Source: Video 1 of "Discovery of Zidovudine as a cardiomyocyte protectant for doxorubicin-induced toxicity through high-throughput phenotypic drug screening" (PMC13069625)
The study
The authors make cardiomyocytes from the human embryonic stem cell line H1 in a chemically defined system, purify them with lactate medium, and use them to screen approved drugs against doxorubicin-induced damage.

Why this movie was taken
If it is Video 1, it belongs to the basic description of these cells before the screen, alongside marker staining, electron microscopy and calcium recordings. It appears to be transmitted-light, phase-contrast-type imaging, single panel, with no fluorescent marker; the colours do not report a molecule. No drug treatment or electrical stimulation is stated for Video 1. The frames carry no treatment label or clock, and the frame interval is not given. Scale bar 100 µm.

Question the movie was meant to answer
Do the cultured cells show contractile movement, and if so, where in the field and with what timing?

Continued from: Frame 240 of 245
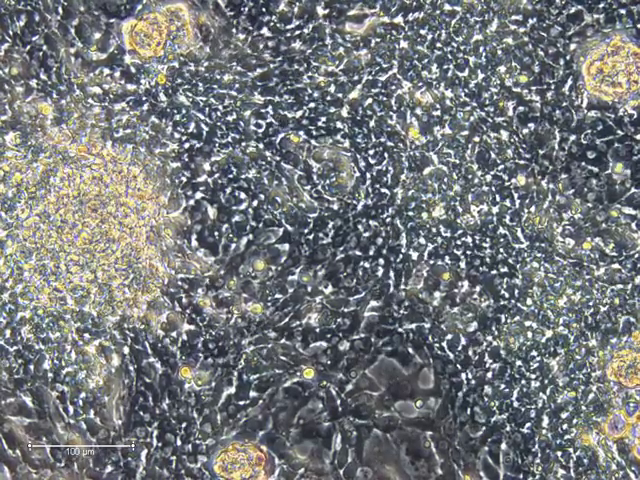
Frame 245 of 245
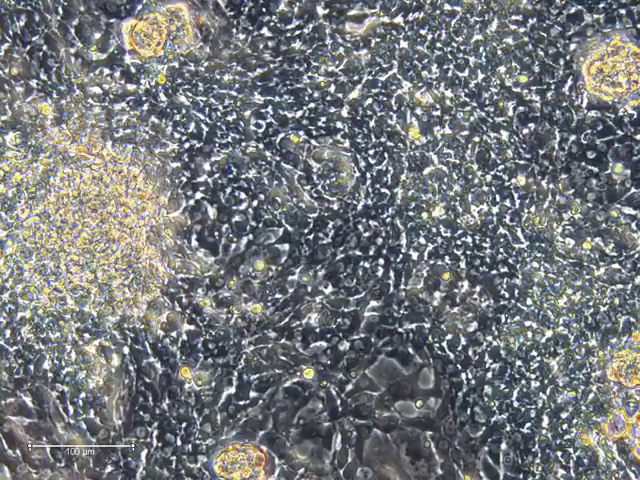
The sheet ends the movie at rest, probably in late diastole. The mound, the paired refractile cluster, the spheres flanking the whorl and the flat cells below the centre hold their spacing. The image grain refreshes across the field at frame 241 without moving any cells in the pattern of a beat, so a refresh of this kind is not what produced the contractions.

Overall, the culture beat six times. Each beat moved most of the field together by about half a micrometre to 2 µm in the same pattern, with strong inward shortening of the mound and around the paired refractile cluster, and little movement in the flat cells and the whorl's core. The cycle lengthened from 36 to about 41 frames, which fits spontaneous pacing better than a fixed stimulus, though without a frame interval it gives no true rate. Cells that hardly moved may be non-muscle, weakly activated, evenly balanced between neighbours or firmly anchored. Without calcium or voltage recordings, the movie cannot tell these apart, nor show which cells set the rhythm.

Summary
The culture is a dense, attached sheet, probably of H1-derived cardiomyocytes with some non-muscle cells, and it beats as a whole. In cardiomyocytes generally, pacemaker depolarisation opens calcium channels, released calcium lets cross-bridges shorten sarcomeres, gap junctions recruit neighbours, and calcium removal relaxes them. Only the mechanical result is visible here.

Six beats occur. Their main pulls fall at frames 30, 66, 102, 140, 180 and 221, and their main recoils at frames 36, 72, 108, 146, 186 and 226. A weaker first stage is caught at frames 28, 64 and 218. In every beat most of the field moves by about half a micrometre, and by 1-2 µm at the strongest places, with the same size and nearly the same pattern. The thick mound narrows from all sides by about one and a half per cent, and cells converge on the paired refractile cluster beyond it. The whorl's core and the flat cells below the centre barely move. After each fast recoil about a third of the shortening remains and fades slowly until the next beat. The cells then return to the same relative positions.

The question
Yes. The cells show contractile movement, nearly synchronous to within about two frames across the field. It is directed toward local centres, most clearly the mound and the paired refractile cluster. Each twitch stays above half its height for about five or six frames. Beats follow every 36, 36, 38, 40 and 41 frames. A video-encoding artefact is very unlikely, because opposed movements repeat in place while an image refresh at frame 241 moved nothing. Without a frame interval there is no true rate: 30 frames per second would give about 0.8 Hz, but a faster recording could bring it near 1.5 Hz. The lengthening cycle, if frames are evenly spaced, favours spontaneous beating over fixed-rate pacing. Stillness of some cells does not prove that they lack contraction.

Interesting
1. The strip between the mound and the paired refractile cluster moves first, toward the cluster, and is then pulled back as the mound shortens. The mound starts slightly later and releases earlier than the rest. On rigid dishes, monolayers of related cells show such multiphasic movement where neighbours differ in strength or attachment, although their action potentials match (PMC9299844). Confidence is high for the sequence, low for the cause. Voltage or calcium imaging of the same field, then repeating on a soft gel, would separate late excitation from mechanics.

2. The flat cells below the centre and the whorl's core hardly move while their surroundings do. They could be non-muscle, weakly activated, firmly anchored, or balanced between opposing pulls. Confidence is moderate for the stillness, low for the cause. Calcium imaging with traction-force microscopy, then staining the same field for troponin T and connexin 43, would tell these apart.

3. The cycle lengthens by more than a tenth over six beats, whereas clusters from human embryonic stem cells varied by about 2% between beats (PMC6773847). Cooling on the stage is one possible cause, since related human cells beat more slowly when cooler (PMC10098744); pacemaker drift is another. Confidence is low with five intervals and a resolution of about two frames. Longer recordings with known timing and controlled temperature, with and without the pacemaker-current blocker ivabradine, would test this.

